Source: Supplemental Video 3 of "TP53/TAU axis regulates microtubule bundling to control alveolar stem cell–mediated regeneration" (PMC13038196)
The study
The authors purify small, cuboidal alveolar type 2 cells (AT2s) from mouse lungs, culture them flat on fibronectin so that they differentiate through a transitional state towards large, thin alveolar type 1 cells (AT1s), and ask how the microtubule cytoskeleton is organised during this change of shape.

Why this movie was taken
It is one of a pair of live recordings of control cells, at day 7 and day 14 of culture. The caption gives only the video number; from the order in the text this should be day 14, the late stage chosen to capture AT1s, but the day is not printed in the frames. Cells carry lentiviral EB1-EGFP (shown in grey), a fluorescent protein that tracks the growing plus ends of microtubules, seen as small bright comets. Single panel, single channel. The methods give one frame every 1.5 s; no clock or scale bar is visible.

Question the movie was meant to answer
Where in the cell do microtubule plus ends grow, in which directions, and how do they move over time?

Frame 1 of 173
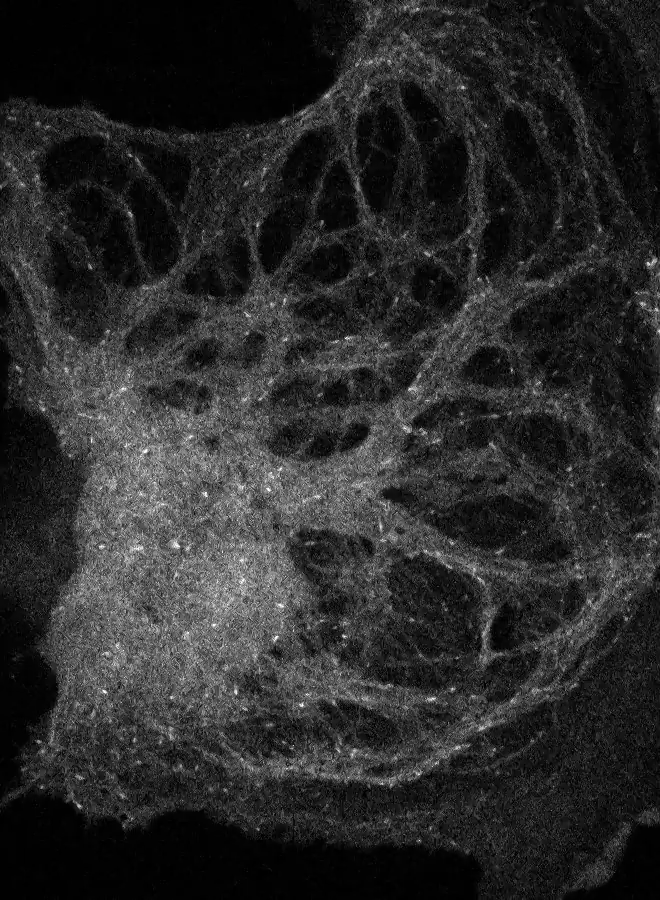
This epithelial cell, raised from a mouse AT2 on fibronectin, has spread into a broad sheet, as expected of a cell nearing the AT1 state, although no fate marker is shown and day 14 is inferred. Microtubules grow by adding tubulin at their plus ends. EB1 binds the freshly added, GTP-like lattice and leaves as it matures, so EB1-EGFP should mark growing ends as comets, while unbound protein fills the cytosol. Stable or shrinking microtubules carry little EB1, so the comets report growth rather than the whole array.

The cell is already strongly regionalised. Its body holds a bright, hazy EB1 pool, probably because cytoplasm is thicker there around the nucleus, with comets scattered through it. Beyond it, cytoplasm forms branching strands around dark oval areas, which could be vacuoles, very thin cytoplasm or regions displaced by organelles. Faint fibrous signal runs along these strands and in curved bundles parallel to the outer rim, probably weak EB1 binding along microtubule lattices. Comets also lie in strands and near the margin, so growing ends are not confined to the cell centre, and no single dominant organising focus stands out. One frame cannot give direction; the 1.5 s series will test whether ends grow outward, inward or along the rim.

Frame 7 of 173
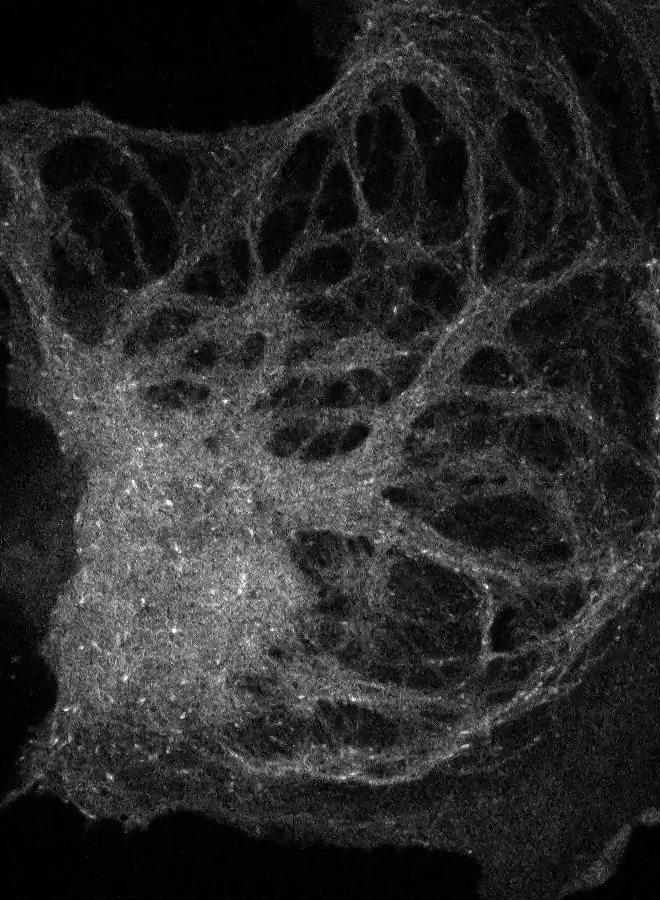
Microtubule plus ends are turning over within an architecture that barely changes over these roughly 9 s. Most comets in the cell body, in the strands and along the rim bundles shift, appear or fade from frame to frame, as expected if growing ends gain fresh EB1-binding lattice and lose it as it matures or when growth stops. Meanwhile the strands, curved bundles and dark ovals keep their outlines, so the sheet is not reshaping on this timescale.

Not every EB1 signal travels. In the cell body, an elongated streak near the edge facing the dark areas and a compact spot elsewhere both stay nearly in place for several frames. The streak may be several ends growing in succession along one track. The spot may be a stalled end, one growing vertically, or an EB1 cluster; a single freely advancing comet in the imaging plane fits poorly. Comets are too crowded to assign a prevailing direction, inward or outward, so polarity remains open.

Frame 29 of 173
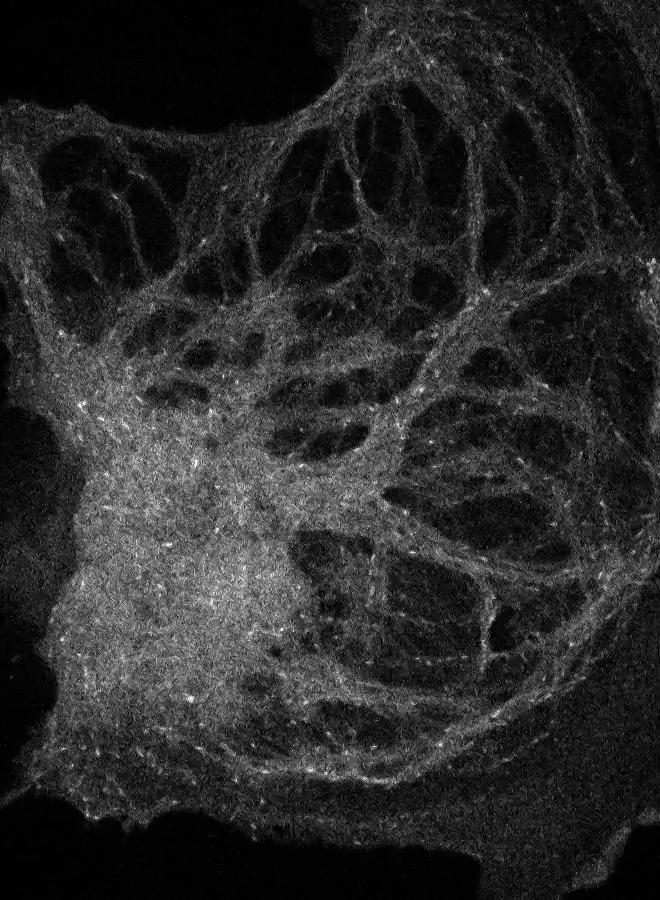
Microtubules keep growing along the same routes over these roughly 33 s, while the cell's strands, rim bundles and dark ovals hold their layout. The short strand crossing the dark region beside the body carries EB1 comets in view after view, some travelling away from the larger branch and some back toward it. Its microtubules therefore seem to lie in both orientations. A fine line meeting its far end also shows repeated rows of spots. New ends probably follow existing microtubules or are confined by narrow cytoplasm; repeated growth of one microtubule is also possible.

Comets also lie inside parts of the dark region next to the body, so at least some cytoplasm spans it. This favours very thin cytoplasm there, though a vacuole with cytoplasm above or below would look similar.

The two stationary signals noted earlier in the body do not persist: the streak fades over about 15 s and the compact spot is no longer distinct. That argues against durable EB1 clusters and fits temporary growth sites.

A prevailing direction now emerges. In the body, comets drift on average away from its middle toward its edges, and in the thin margin below it most advance to the free edge. Along the strands and rim, ends run both ways in similar numbers.

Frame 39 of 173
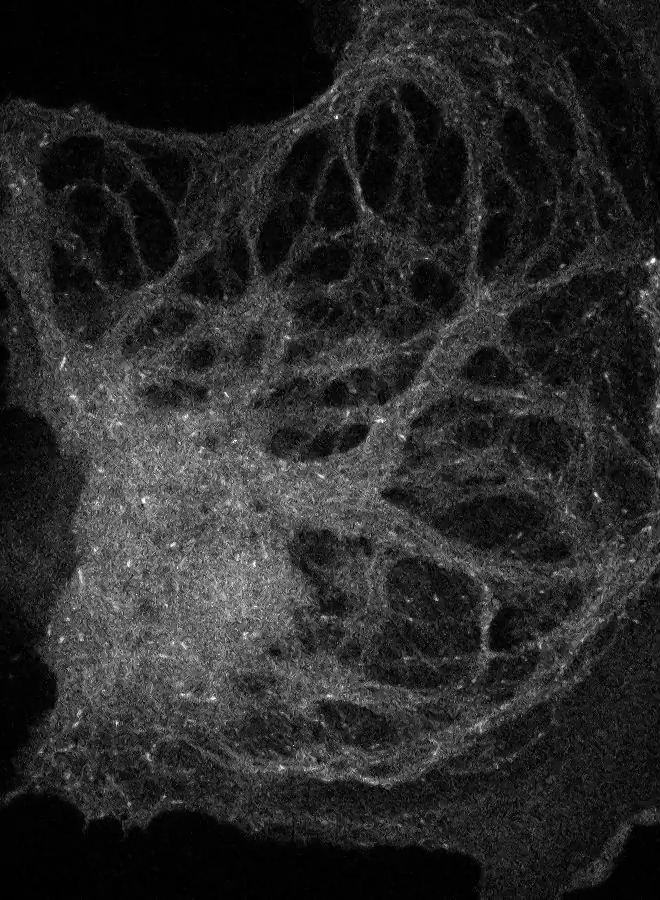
Microtubule growth keeps renewing itself over these 15 s, and in the cell body it returns to particular sites. At one, toward the strand-rich side, oblique EB1 streaks recur in nearly the same place and orientation for about 12 s, then become indistinct. At another, near the lower rim, a compact signal gives way to streaks lying end to end along one line. A single freely advancing end should have left either site, so successive ends probably follow shared tracks there. Repeated regrowth of one microtubule, or a slowly growing end, remains possible.

Elsewhere in the body most comets are replaced. Neighbouring ones point in different directions, which fits a mixed-orientation array, although orientation alone does not reveal which way an end is growing. The strand and fine line beside the body still carry EB1 signal, and the surrounding strands barely deform, so plus-end turnover remains much faster than remodelling of the cell sheet.

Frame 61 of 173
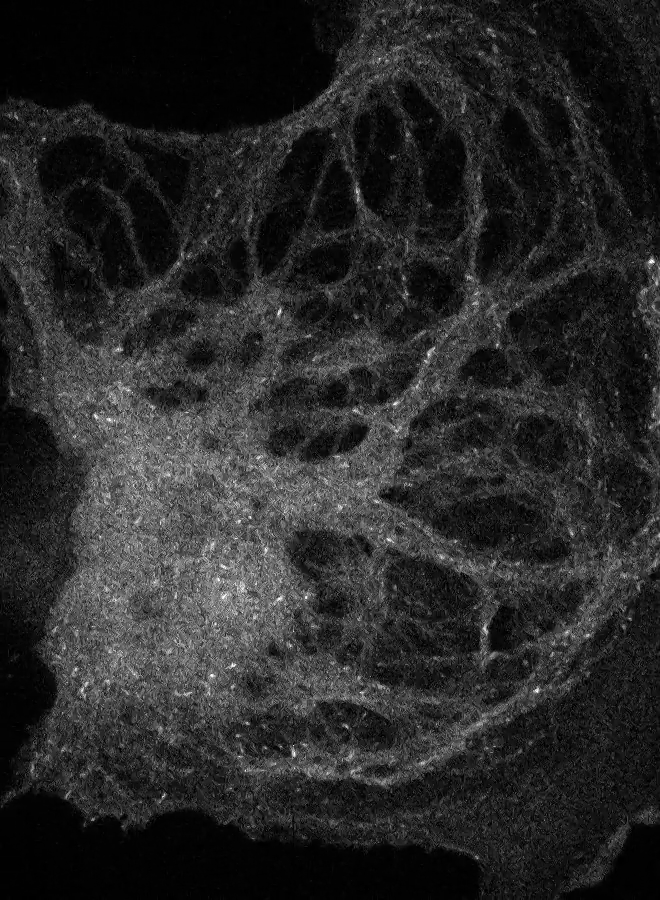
Microtubule growth becomes more concentrated in one part of the cell body, beside the dark areas, late in these 33 s. That region is mostly diffuse EB1 haze at first. From about frame 54 it holds a loose group of bright comets, nearly twice its usual number, still present at frame 61 though its individual spots differ. Several plus ends are therefore probably growing there in succession. A local nucleation site, such as a centrosome or Golgi, could supply them, but the comets form no clear radial pattern, so I would not call it an organising centre. A dim round patch nearby in the body also becomes clearer, perhaps an organelle excluding EB1, so a slight focus change could contribute to both.

Lower in the body, a compact signal gives way within about 6 s to oblique streaks at the same place, then fades, again fitting brief, site-restricted growth. The strand beside the body still carries EB1, and the main strand network holds. In the thin margin below the body, most comets that can be followed advance to the free edge; within the body the outward drift is weak over this interval.

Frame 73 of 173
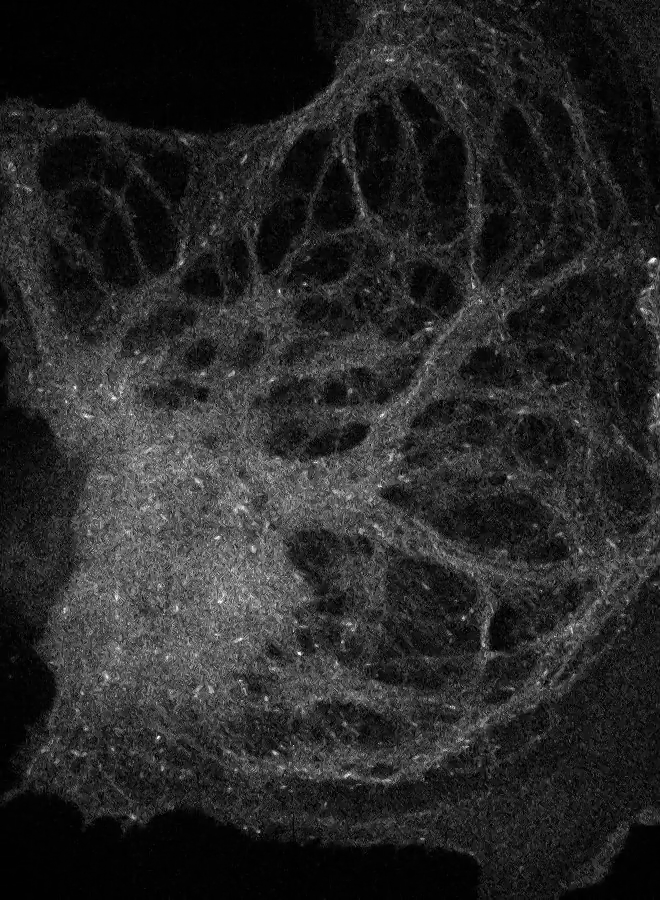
The burst of microtubule growth beside the dark areas proves temporary. EB1 comets stay prominent there for about the first 9 s of these 18 s, as short streaks at differing angles, then dwindle to scattered spots in diffuse haze. Counting from frame 54, the group lasts roughly 20 s. The angles fit plus ends growing along several tracks, and the decline probably means that ends stopped growing, left or moved out of focus faster than new ones replaced them. This weakens the idea of a steadily active nucleation site, but a focus change cannot be excluded. The dim round patch remains faintly visible after most comets have gone, so a large focus shift is less likely.

Around frame 63, a line of comets also appears where the body narrows into the thick strand. Changing streaks recur there through frame 73, so this neck probably channels successive ends along shared tracks. Too few can be followed there to tell whether they enter or leave the strand, but across the body as a whole the comets drift outward. The strand network barely changes.

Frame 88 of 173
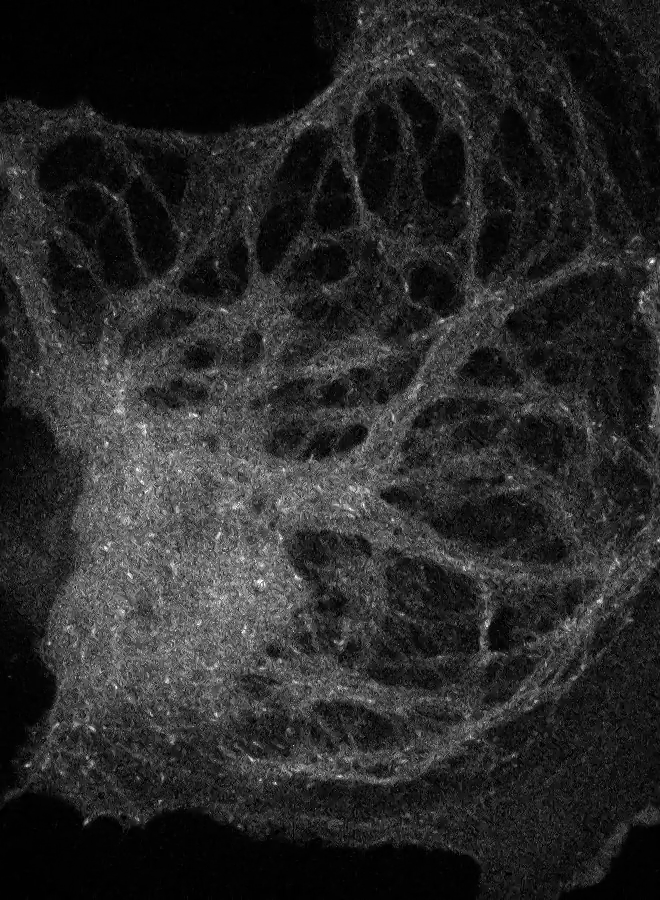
Microtubule growth continues where the cell body funnels into its strands, without becoming more abundant there overall. In the neck leading to the thick strand, EB1 streaks keep recurring throughout these roughly 22 s, in numbers no higher than in the first minute. By frame 88 they form a cluster of short, roughly aligned streaks reaching farther toward the fork. This supports the earlier idea that narrow cytoplasm channels successive ends along shared tracks. A second route becomes busier from about frame 83, where the body meets the strands on its upper side. Comets there line up end to end and are replaced along the same line through frame 88, so bundled microtubules probably guide new ends at this junction too. Across the body, comets again drift outward on average, although the neck itself yields too few clear runs to say whether its ends mostly enter or leave.

Beside the dark areas only scattered comets remain, with a compact signal at frame 88 too new to interpret. The strand network persists, but some ovals farther out look rounder and more sharply bordered, from slow remodelling or a slight focus change.

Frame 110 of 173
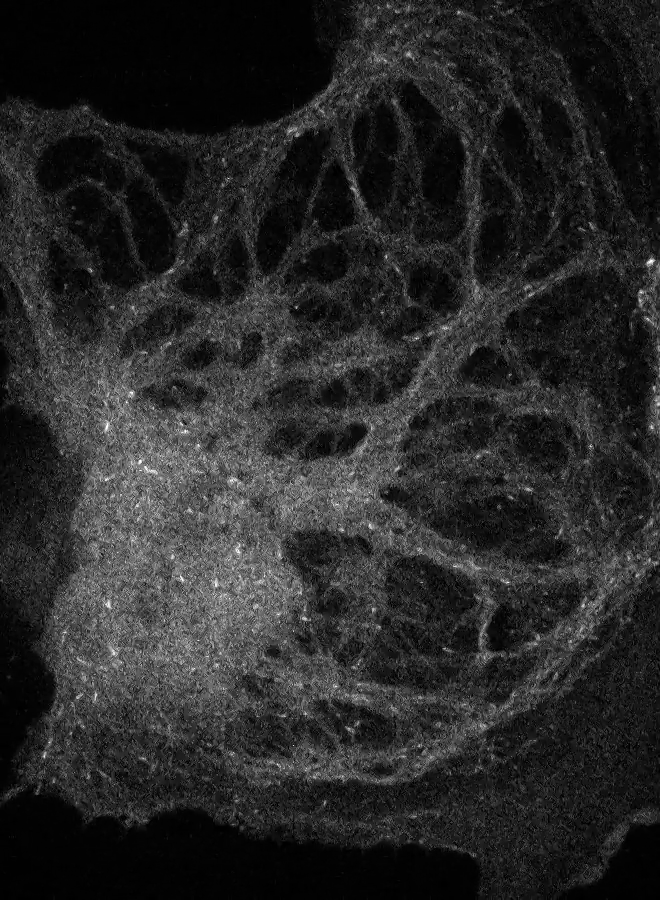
Microtubule growth disperses again over these roughly 33 s. In the neck leading to the thick strand, aligned EB1 streaks continue through about frame 104, then bright comets fall by more than half, leaving mostly haze by frame 110. The neck may hold a lasting track that ends use unevenly, but it carries few comets at a time, so a lull this short could also arise by chance. The compact signal beside the dark areas is already gone by frame 92, so it was another brief growth site. At the upper junction the end-to-end line breaks up, though isolated bright signals still recur nearby.

A short row of oblique streaks in the upper body at frame 110 is too new to interpret. The dim round patch stays in place, arguing against a large focus change, but bleaching or slight defocus could still hide weak comets.

The main strands persist, while some outer ovals lose their sharp round borders, so that earlier rounding was not a sustained trend. Comets keep drifting outward on average in the body and toward the free edge in the thin margin below it, while along the strands and rim they run both ways.

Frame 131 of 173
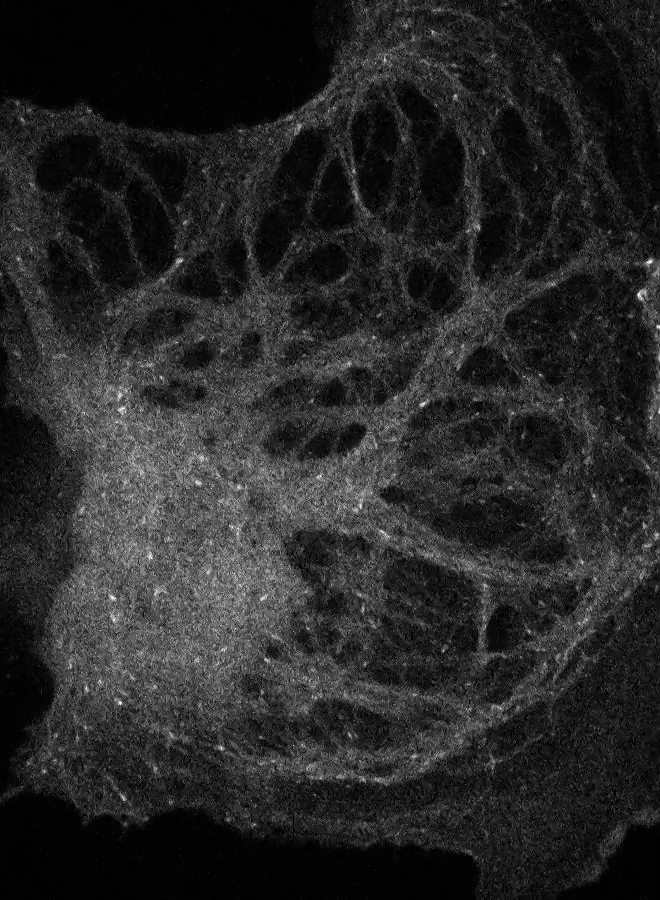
Microtubule growth changes sites again over these roughly 32 s, and the neck leading to the thick strand becomes active again. Comets return there from about frame 113, and bright EB1 streaks gather near its fork by frame 124 and are still there at frames 127 and 131, so the quiet spell around frame 110 was short. This fits a lasting track used unevenly.

The oblique streaks in the upper body prove short-lived, recurring at about the same place at frame 113 and fading by frame 121. Closer to the neck, comets form a short row at frames 121 and 124, then scatter. Several ends probably followed one path there, but only for seconds, so not every aligned group marks a durable track.

The main strands hold, while some outer ovals become rounder and sharper again. Small round clearings also stand out in the dark region beside the body. Thin cytoplasm may be shifting reversibly around vacuoles or organelles, although slight refocusing could do the same. Comets in the body still drift outward on average, and those in the margin below it toward the free edge; strands carry ends in both directions.

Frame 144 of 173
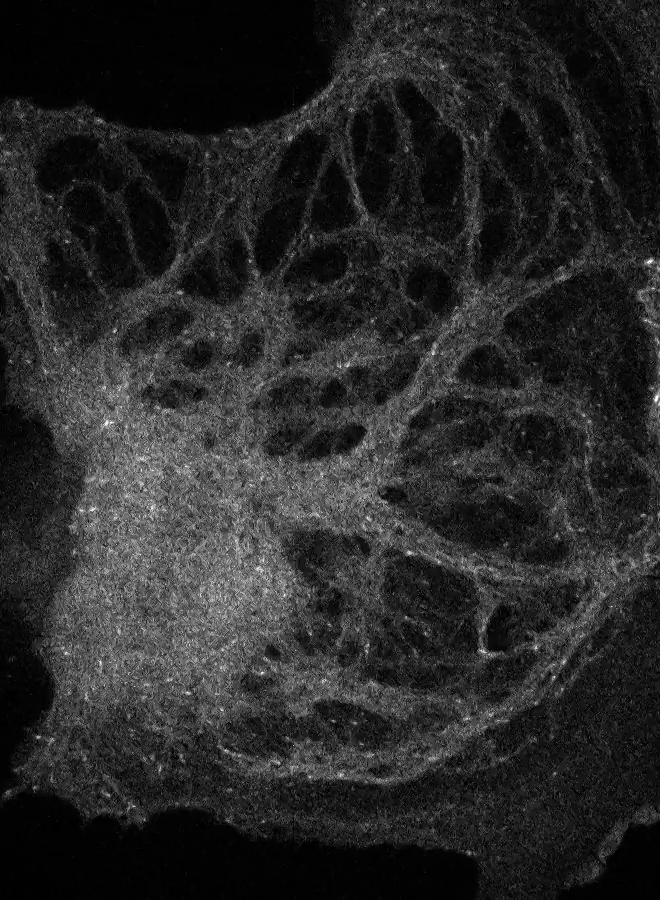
Microtubule growth in the cell body is at its sparsest in these roughly 20 s. Detectable EB1 comets there number about 100 per frame, against about 120 through most of the earlier recording, and the diffuse EB1 haze is slightly dimmer too. Fewer growing ends, bleaching or slight defocus could each contribute. Along the edge facing the dark areas, short streaks recur from frame 133 to frame 142 with changing positions and angles, but they are no more numerous than usual there, so this is ordinary turnover rather than a second burst. In the neck, comets thin out from about frame 137.

Lower in the body, oblique streaks line up end to end at frame 135, and a similarly tilted one appears at almost the same place at frame 140. Ends probably reused one track, although regrowth of one microtubule is possible.

The main strands hold, and thin dividers between neighbouring ovals beside the neck are fainter than they were at the start. Comets in the body and in the margin below it still drift outward on average.

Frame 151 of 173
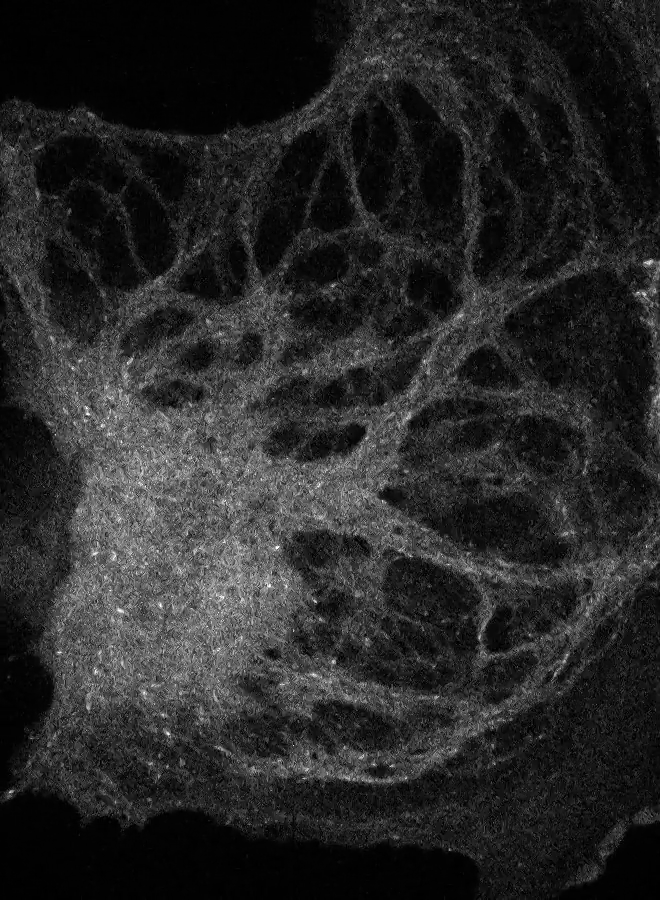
Microtubule growth continues at short-lived sites in the cell body over these roughly 10 s, and comets become more numerous there, from about 100 per frame to nearly 130 from frame 146 on. The body's EB1 haze brightens slightly as well, while the outer strands and thin margins begin to dim. Opposite changes in thick and thin parts fit a slow focus shift toward the body at least as well as a real rise in growth.

In the upper body, two oblique EB1 streaks hold nearly the same places from frame 145 to frame 147 and are fading by frame 149. Near the edge facing the dark areas, a compact signal becomes prominent at frame 147 and remains almost in place through frame 150. Slowly growing ends, or successive ends on one track, could explain both, and a vertically growing end could also explain the compact signal.

The neck stays mostly quiet, with scattered comets, and the main strands hold. The interval is too short to give the body's net direction.

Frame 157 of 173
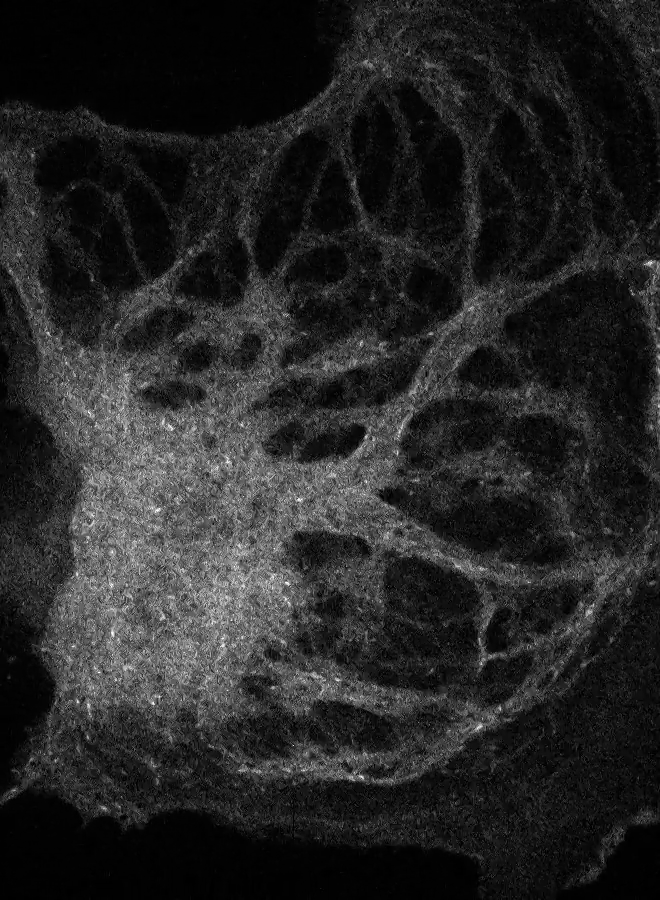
Microtubule growth keeps shifting among brief sites in the cell body over these roughly 9 s, while the thin outer parts of the cell lose EB1 signal. The strands and rim dim by about a tenth and the outermost flat margin by about a fifth, but the body stays as bright or slightly brighter. Bleaching would dim both, so a focus shift toward the thicker body is the simplest explanation; thinning of the outer cytoplasm is possible.

Toward the upper body, oblique EB1 streaks recur along nearly the same line from about frame 154 to frame 157, so successive plus ends probably share a track there; repeated regrowth of one microtubule is also possible. Nearer the free side, a compact signal holds its place at frames 153 and 154, then is no longer distinct, as other brief sites have done.

Along the edge facing the dark areas, small comets reappear through frame 157 at changing positions, fitting several ends rather than one fixed cluster. Comet numbers in the lower body hold steady. The main strands keep their layout, and the interval is too short to give a net direction.

